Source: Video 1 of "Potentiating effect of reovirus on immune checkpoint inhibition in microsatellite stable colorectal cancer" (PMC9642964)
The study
The authors test oncolytic reovirus, alone or with an antibody against the immune checkpoint receptor PD-1, on colorectal cancer cell lines and mouse tumours that differ in microsatellite status (stable or unstable) and KRAS status.

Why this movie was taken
It follows cell death in an ex vivo co-culture. LIM2405, a human microsatellite-unstable colorectal cancer line, was cultured with healthy human blood mononuclear cells (PBMCs; 1 cancer cell to 5 PBMCs) for 24 h before treatment. IncuCyte S3 phase-contrast images are overlaid with Nuclight Green (nuclear label) and Cytotox Red (taken up by dead cells); red and green together can look yellow or orange. Four labelled panels: Control (top left, PBS), ICI (top right, anti-PD-1 nivolumab, 2 nM), REO (bottom left, reovirus, 2 MOI), Combo (bottom right, both). Images were taken every 2 h; the printed clocks run from 0 to 6 days (144 h). The size of the scale bar is not legible. The shared caption also covers HT29 cells; the frames supplied are labelled LIM2405 only.

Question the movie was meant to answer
How do cell number, cell shape and dead-cell staining change over time in each of the four conditions?

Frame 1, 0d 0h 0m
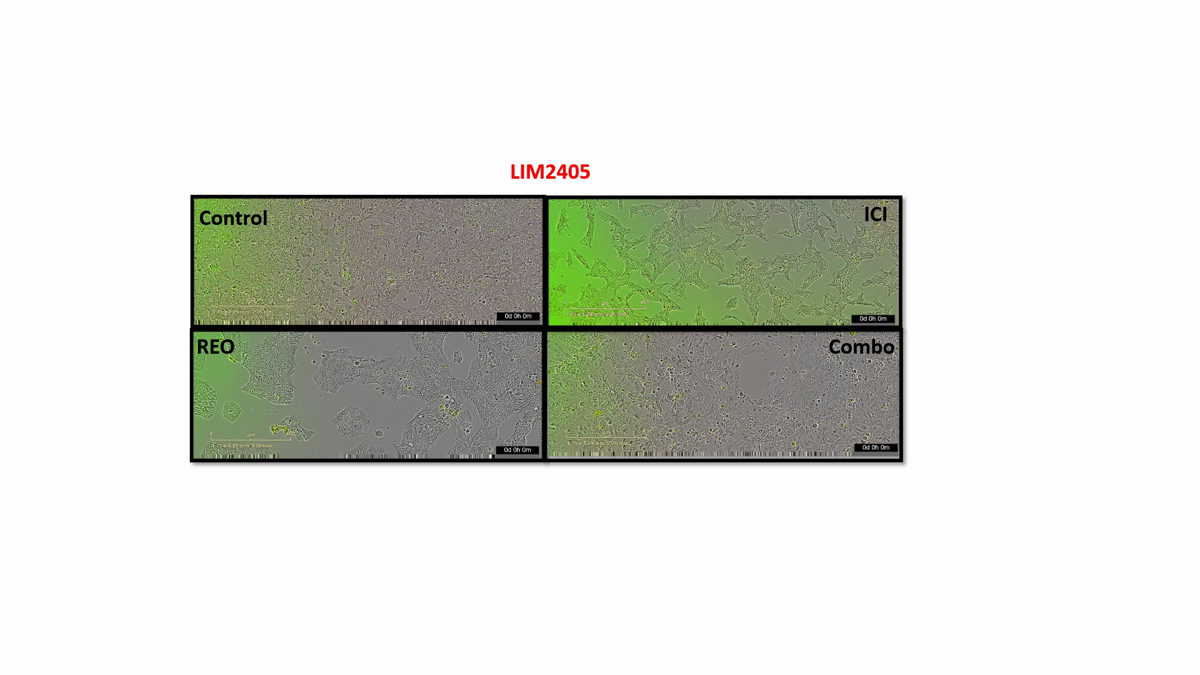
LIM2405 cells are epithelial cancer cells that grow attached to the plate and to each other, and the experiment sets them beside lymphocytes and monocytes from healthy blood. From other work, reovirus enters such cells, replicates in the cytoplasm and kills them by apoptosis or lysis, releasing virus to neighbours, while its double-stranded RNA can trigger interferon and draw in immune cells. T cells restrain killing when PD-1 is engaged by PD-L1, and nivolumab blocks that brake. The experiment asks whether virus, antibody or both turn this co-culture toward tumour death. The donor is presumably unrelated to the tumour, so some T-cell attack could be against foreign HLA.

In this first image the tumour cells look mostly alive: they lie flat and spread, and only scattered spots carry Cytotox label overlapping the nuclear marker, a low level of death. The conditions differ: Control cells form a nearly continuous layer, ICI cells an open network of angular, elongated groups, REO cells cohesive islands, and Combo cells a crowded layer with many rounded cells and one bare patch. Such mature layers take days to grow. The companion HT29 recording opens at the same clock time with round, freshly plated cells, so this image may come from an older or different culture and is a doubtful baseline for treatment. The broad Nuclight-channel haze is background, not nuclei.

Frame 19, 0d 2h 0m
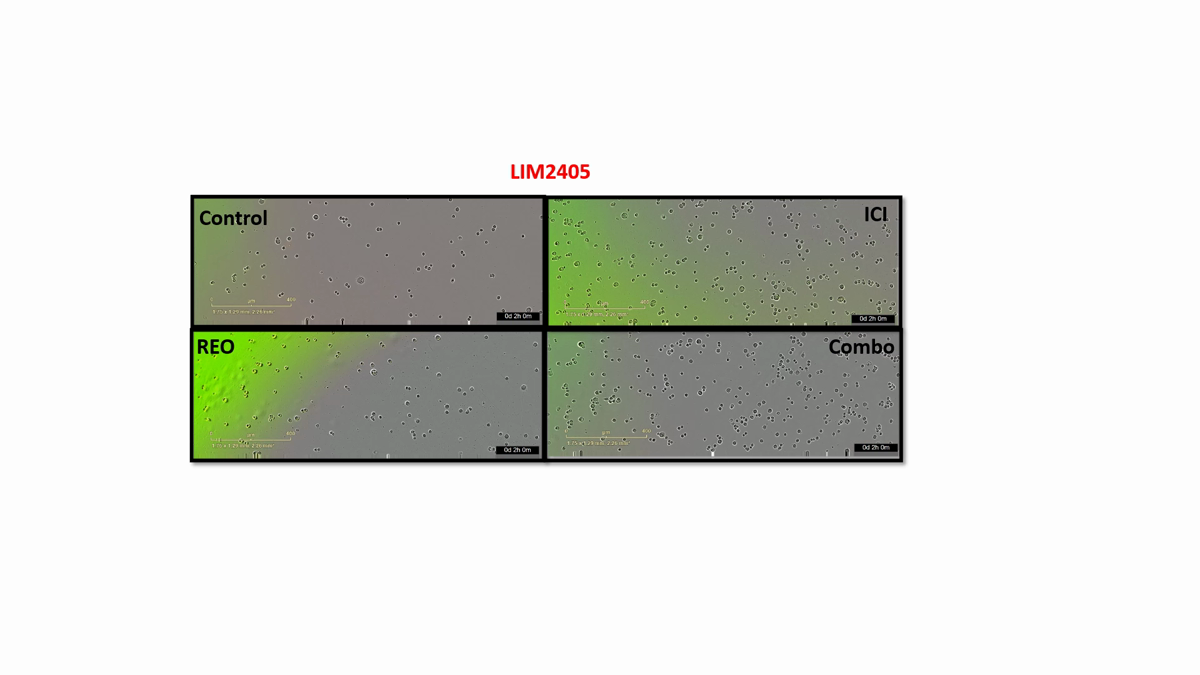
The cells now seen in all four conditions are small, round and mostly separate, with no spread tumour islands or sheets. This is unlikely to be two hours of killing. Control changed as completely as the treated wells, reovirus usually needs many hours to replicate and lyse a cell, and mass death should leave debris and Cytotox-positive remnants, yet almost no distinct Cytotox label is visible. The abrupt switch, with no detaching or retracting cells, suggests that the two time points show different fields or culture stages.

The round cells are most likely tumour cells that have been plated and have not yet spread. Their bodies are about 15 to 20 µm across against the printed 400 µm bar, too large for most lymphocytes, and few cells of lymphocyte size lie among them. Many sit in pairs or small groups, as a dispersed epithelial suspension would. The clock therefore probably starts near seeding rather than at treatment.

Cells are about two to three times denser in ICI and Combo than in Control and REO, too early to credit to treatment. This sparse state is the safer reference for each condition.

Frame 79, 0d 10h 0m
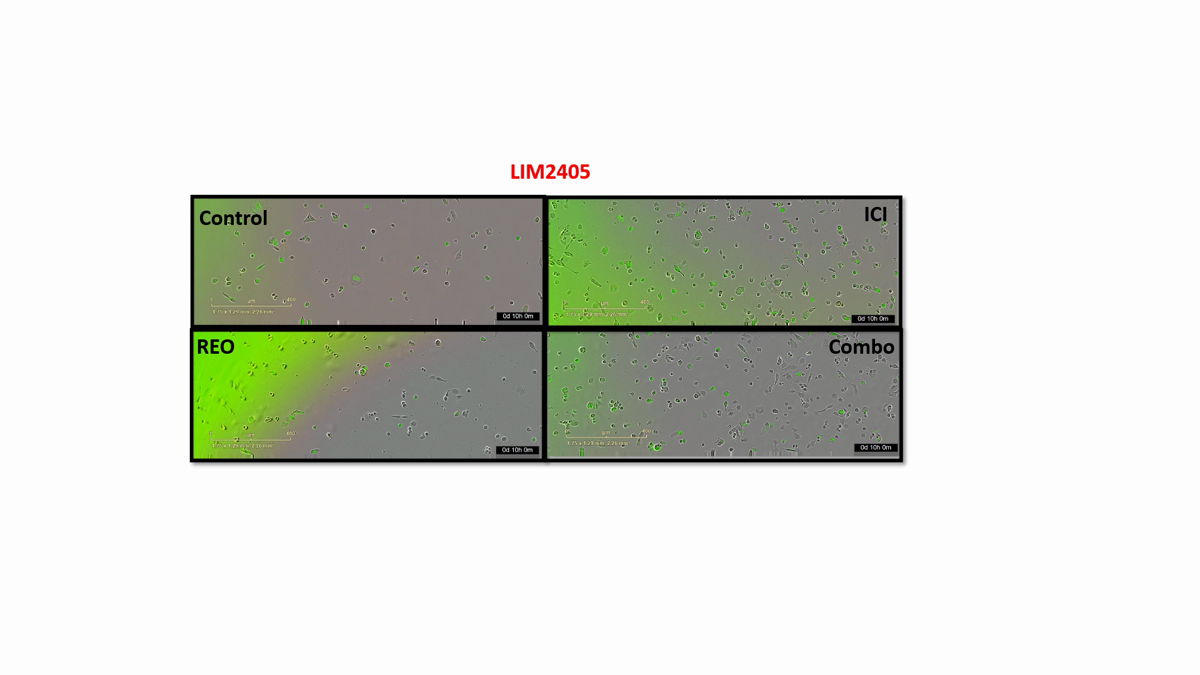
The round cells are now settling: in all four conditions some attach and spread, becoming spindle-shaped or angular with short protrusions. The first elongated cells appear at about 6 h, and more follow by 10 h. They are most likely LIM2405 cells building integrin adhesions and pushing out actin-driven protrusions. Cells that stay round are as large as those that spread, so they are more likely slower tumour cells than lymphocytes.

Distinct Nuclight label, nearly absent at 2 h, builds up in individual cells mainly between 6 and 10 h. This probably reflects dye loading or rising reporter expression rather than new cells, because cell number changes little. Some labelled cells are still round, so labelling does not depend on spreading.

Almost no distinct Cytotox label appears, and REO and Combo cells spread much like Control, so there is no visible treatment effect yet. Spreading from sparse, round cells supports the idea that the clock starts near seeding.

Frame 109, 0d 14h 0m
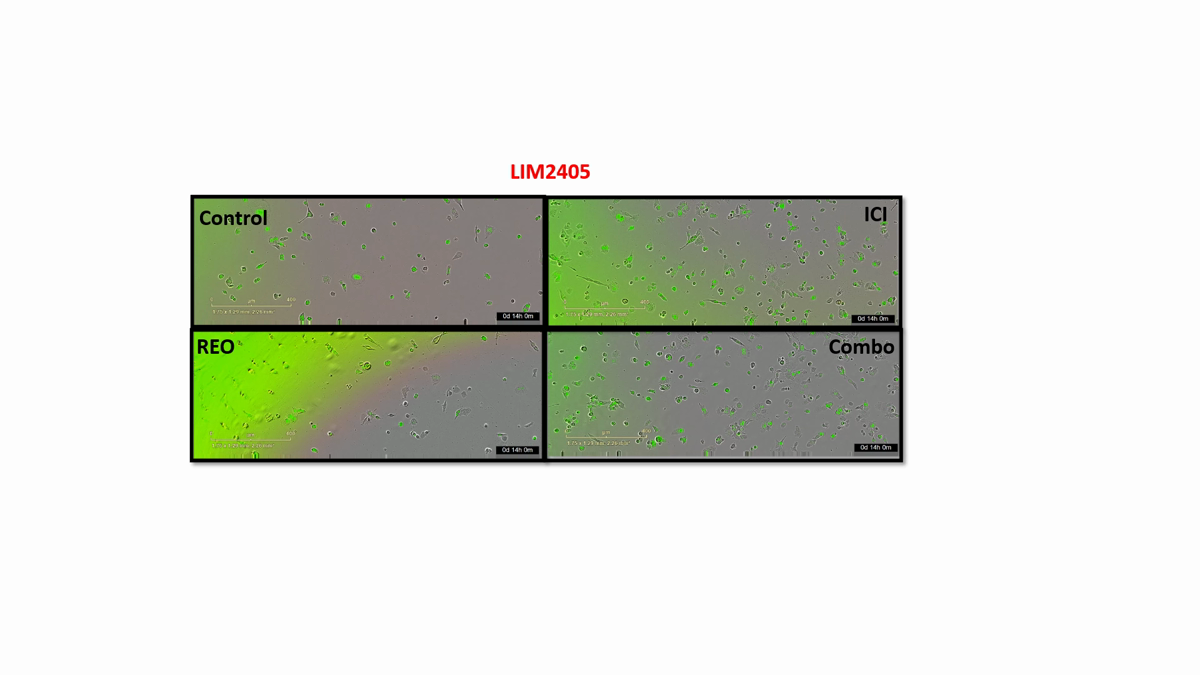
The attached cells keep flattening and becoming polarised, continuing the settling seen at 10 h without entering a new phase. In Control, one angular cell keeps its pointed protrusions from 10 to 14 h while many neighbours stay small and round. In REO, a few centrally placed cells become broader and more angular, and ICI contains long spindle-shaped cells. Such shapes need working adhesions and an intact actin cytoskeleton, so these cells are probably healthy. They remain mostly single or in loose groups, and cell number changes little, so there is no clear sign of proliferation or sheet formation.

Nuclight label becomes somewhat clearer in individual cells, most evidently in Control and Combo, consistent with continued dye or reporter accumulation. Distinct Cytotox label is still nearly absent. If virus is already present, infected cells could be replicating it without yet losing membrane integrity, but nothing here shows infection. The large blurred circles newly visible in REO look out of focus and should not be read as swollen, dying cells.

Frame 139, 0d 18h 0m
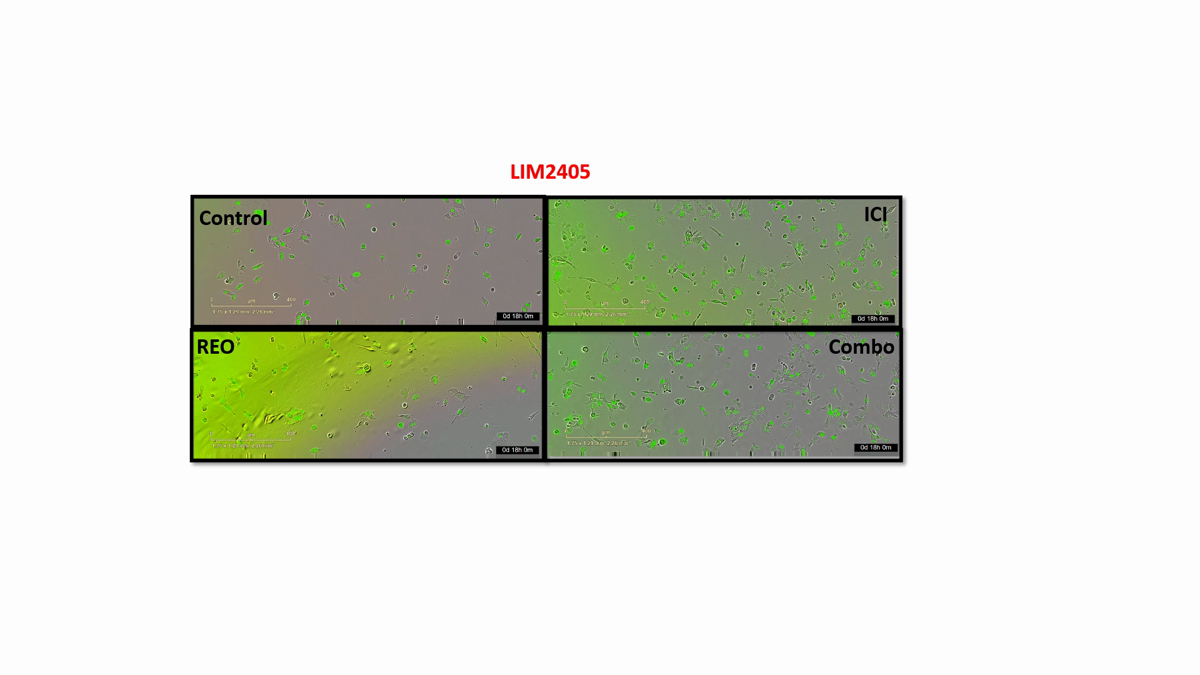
The attached cells are still in the spreading phase, now remodelling their shape rather than simply flattening. In Control, the angular cell followed since 10 h keeps its points, while several neighbours lengthen into labelled spindles. ICI and Combo also show more elongated cells among the round ones. In REO, some of the broad, angular cells draw out longer processes and shift position, which suggests active actin turnover and adhesion renewal, so these cells are probably still healthy. If reovirus is replicating inside them, it has not visibly disrupted their shape.

Nuclight label grows clearer in individual cells, most obviously in ICI and Combo, while cell number changes little, again favouring accumulating label over proliferation. A close labelled pair in REO could be recent daughters, but no division was seen.

Distinct Cytotox-positive cells remain almost absent. The yellowing haze in REO is diffuse background, so the cells lying in it should not be counted as dying.

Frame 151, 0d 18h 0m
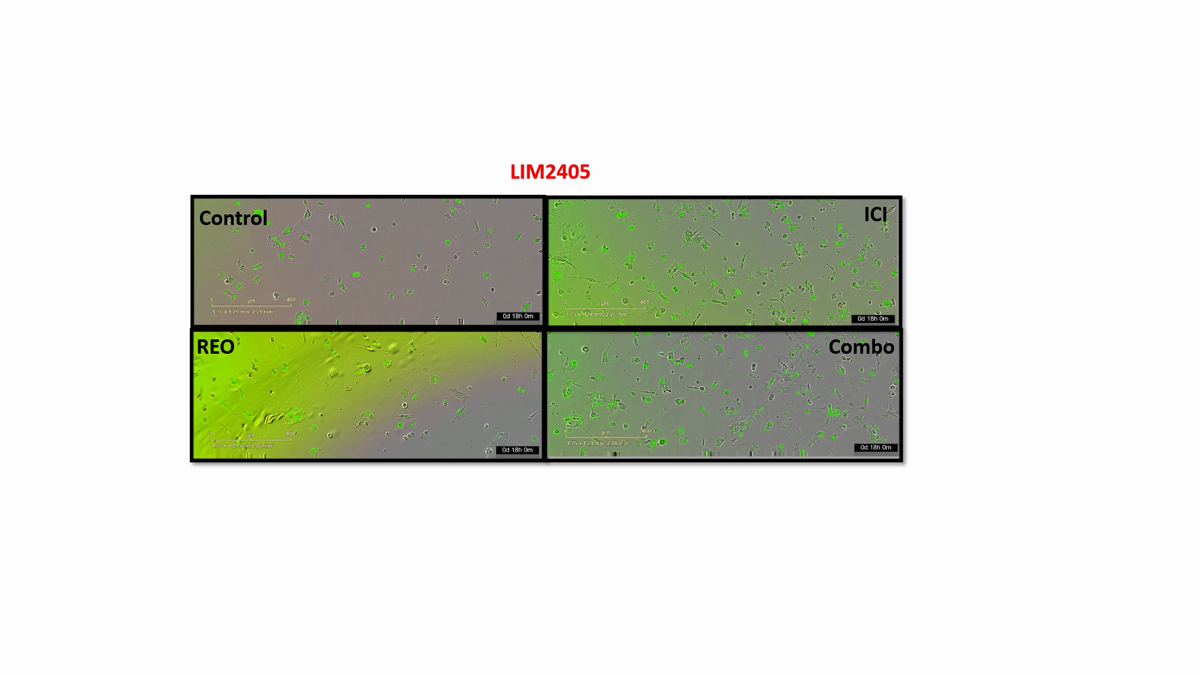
The culture has not advanced: the clock still reads 18 h in all four conditions, and the same cells keep the same positions, outlines and Nuclight label. This is the same time point held, so the lack of movement does not mean that the cells have stopped migrating or that virus or antibody has had no effect.

The state at 18 h is still one of attached, mostly separate cells. An ICI cell holds a long, thin process, Combo cells form loose labelled clusters, and REO cells keep broad, angular outlines. These shapes suggest working adhesions and cytoskeleton. No distinct Cytotox-positive cells stand out in any condition, so widespread loss of membrane integrity is not evident. Few cells of lymphocyte size are visible between the attached cells, so immune contact is not apparent at this stage; whether virus is present cannot be told from these images.

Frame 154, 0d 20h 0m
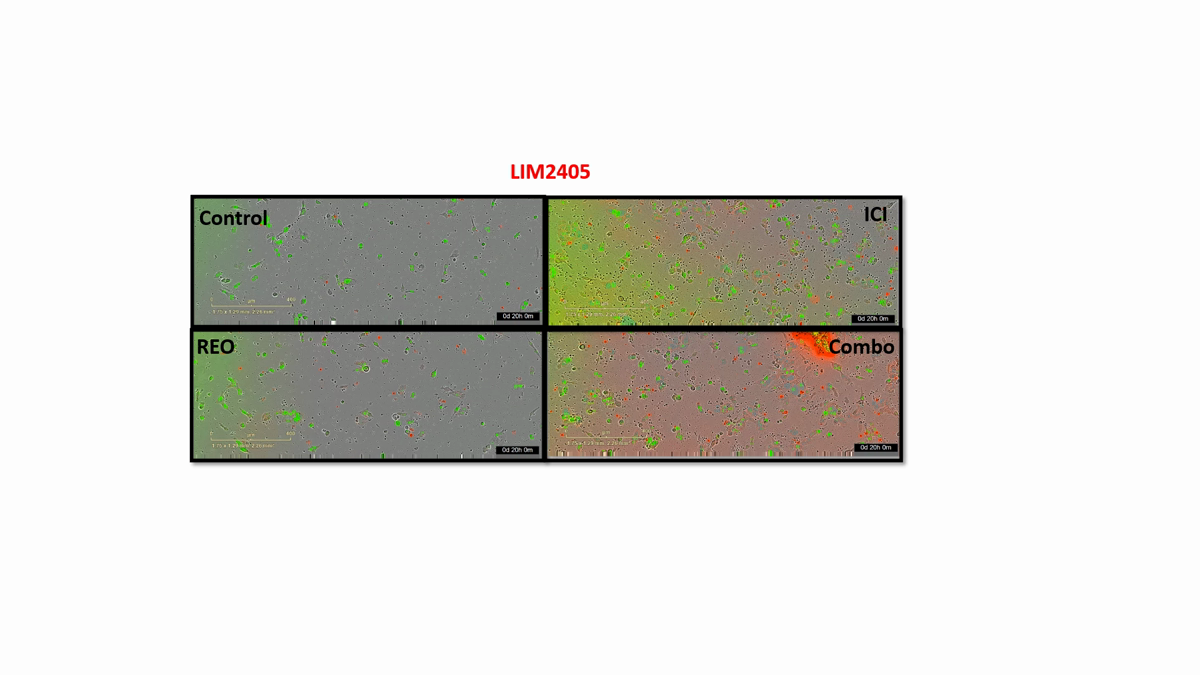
The co-culture probably begins here: in all four conditions, many small, round cells appear between and beside the attached cells within one 2 h interval. Division could not produce so many so quickly, and at roughly 5 to 10 µm they are far smaller than the tumour cells, so they are most likely PBMCs, mainly lymphocytes, just added and settling. The attached cells, most likely LIM2405, shift together by about 20 µm in every condition, and REO's strong background haze vanishes, as expected if the plate was taken out and the medium topped up or changed. The tumour cells persist: Control's angular cell keeps its long process, and REO's labelled cluster stays in place relative to its neighbours.

The immune dose per field is not equal. ICI and Combo gain about three to five times as many small cells as Control and REO, in line with their denser tumour cells.

Distinct Cytotox label also appears, sparse in Control and more frequent in REO, ICI and Combo. Many positive spots are small, suggesting PBMCs damaged during preparation, revealed if the dye was added too. Combo's large, bright patch could be clumped dead cells or debris. If treatment follows 24 h of co-culture, these differences precede it.

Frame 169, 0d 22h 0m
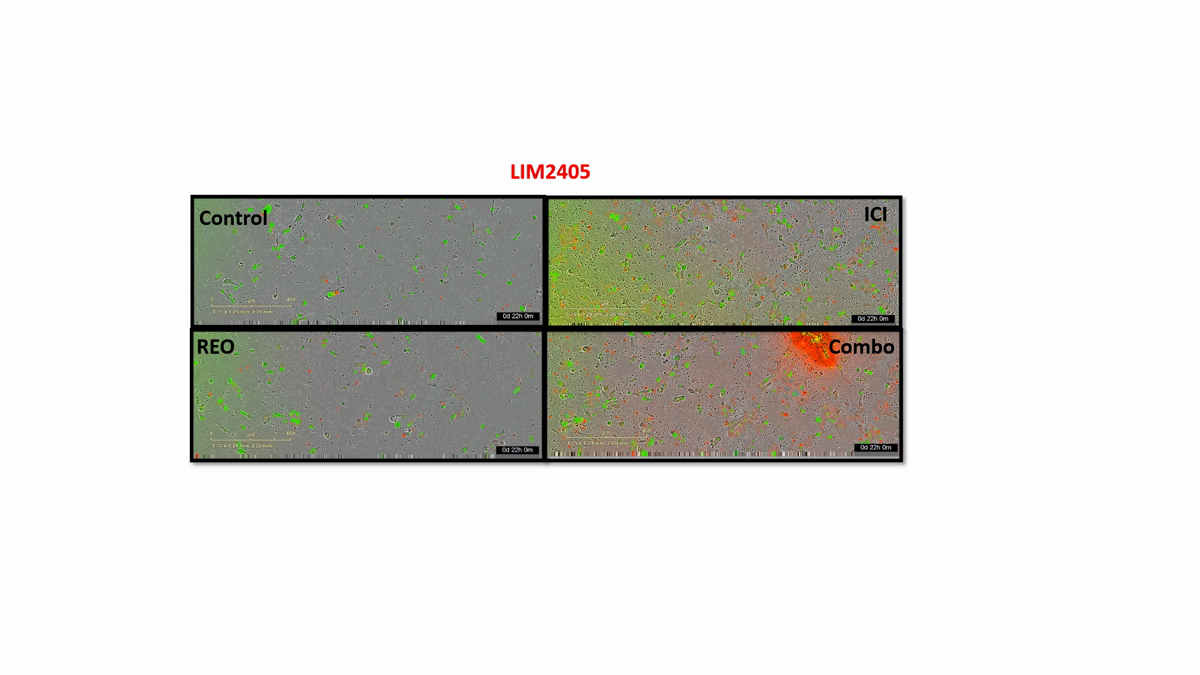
The co-culture is settling after the probable PBMC addition. The small, round cells persist between the attached cells in all four conditions, while the attached cells, most likely LIM2405, keep spreading. This is clearest in ICI and Combo, where more spindle-shaped and angular outlines appear, so adhesion and actin remodelling continue beside the immune cells. Some small cells lie close to tumour cells, but proximity alone does not show T-cell recognition.

Cytotox label changes unevenly. Control stays sparse and REO shows no clear increase, whereas ICI and Combo gain weak, broader signal over some spread cells as well as small bright spots. The spread shape argues against these being long-dead cells; early membrane leakage, attached dead PBMCs or signal from the other channel could explain it. Combo's bright patch extends farther into view, probably clumped dead material shifting or taking up more dye, not a spreading killing front. Virus- or antibody-driven death is still not established.

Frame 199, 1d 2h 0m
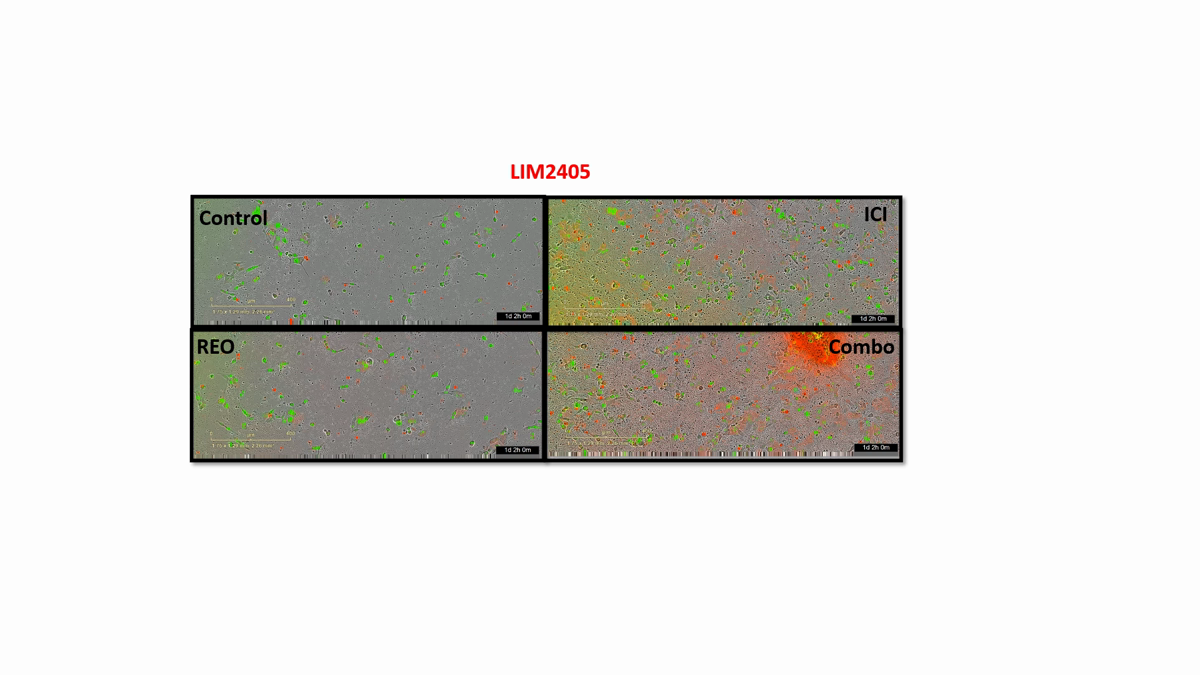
A growing minority of cells is losing membrane integrity while most of the attached population stays intact. Compact Cytotox-positive spots become more numerous or brighter in ICI, Combo and REO between 22 h and 26 h, and Control gains a few. In ICI and Combo, part of the earlier weak, broad signal gives way to sharper, cell-sized or smaller spots. That fits dye binding DNA in individual permeable cells, so channel overlap is unlikely to explain all of it.

Many of the dying cells are probably PBMCs damaged by handling or failing to adapt to culture, although some tumour death cannot be excluded. Control's small rise points to a treatment-independent component, and ICI and Combo began this phase with more cells and more label, so their higher counts do not yet show PD-1 blockade or viral killing. Spindle-shaped, Nuclight-labelled cells persist in all four conditions, without widespread rounding or detachment. Combo's bright patch stays in place without clear further growth, consistent with a settled dead clump.

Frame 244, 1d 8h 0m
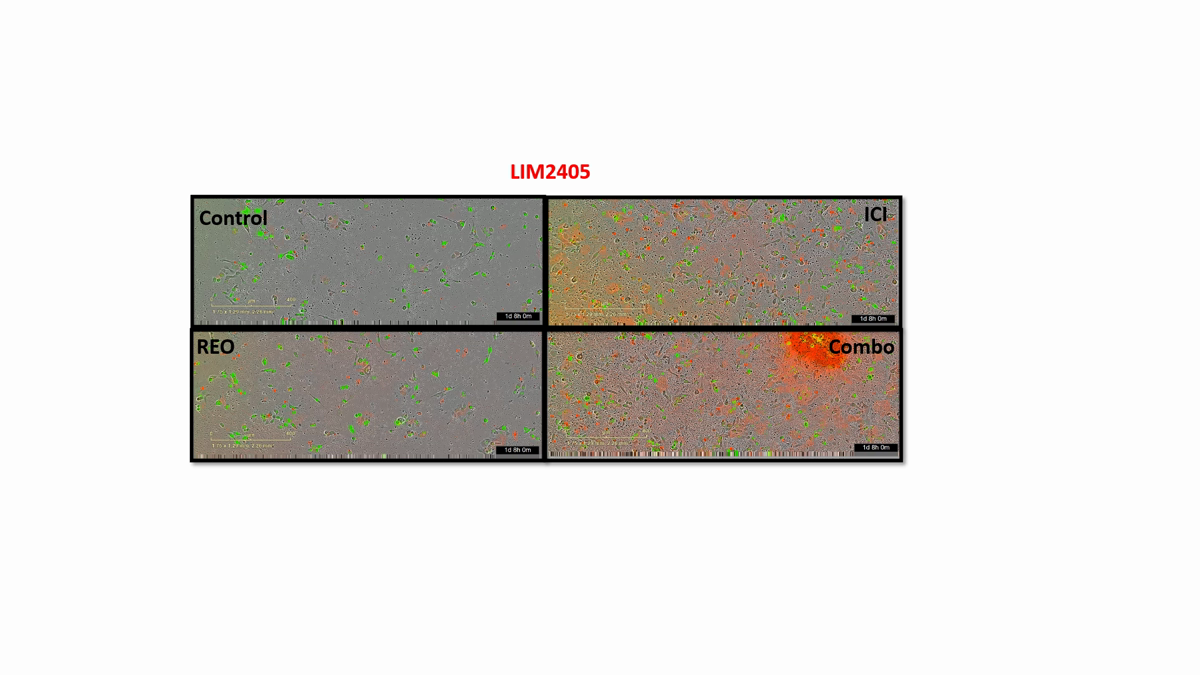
Cell death and tumour-cell spreading now proceed side by side, and the cultures drift further apart. In ICI and Combo, Cytotox label builds up gradually between 26 h and 32 h, partly as more soft patches wider than one nucleus. Control remains sparse, without a sustained rise, and REO changes little. The patches could be clusters of leaky PBMCs, DNA released by dead cells, or signal from material out of focus, so they cannot be counted as dying tumour cells. This also qualifies the previous note: the broad signal did not simply resolve into spots.

The attached cells, probably LIM2405, become longer and more spindle-shaped in ICI and Combo, so many still hold their adhesions and cytoskeleton while label accumulates around them. Combo's bright clump stays put.

If PBMCs arrived near 20 h and were given 24 h before treatment, virus and antibody may not yet be present. The divergence then more probably reflects the denser wells or unequal PBMC survival than PD-1 blockade.

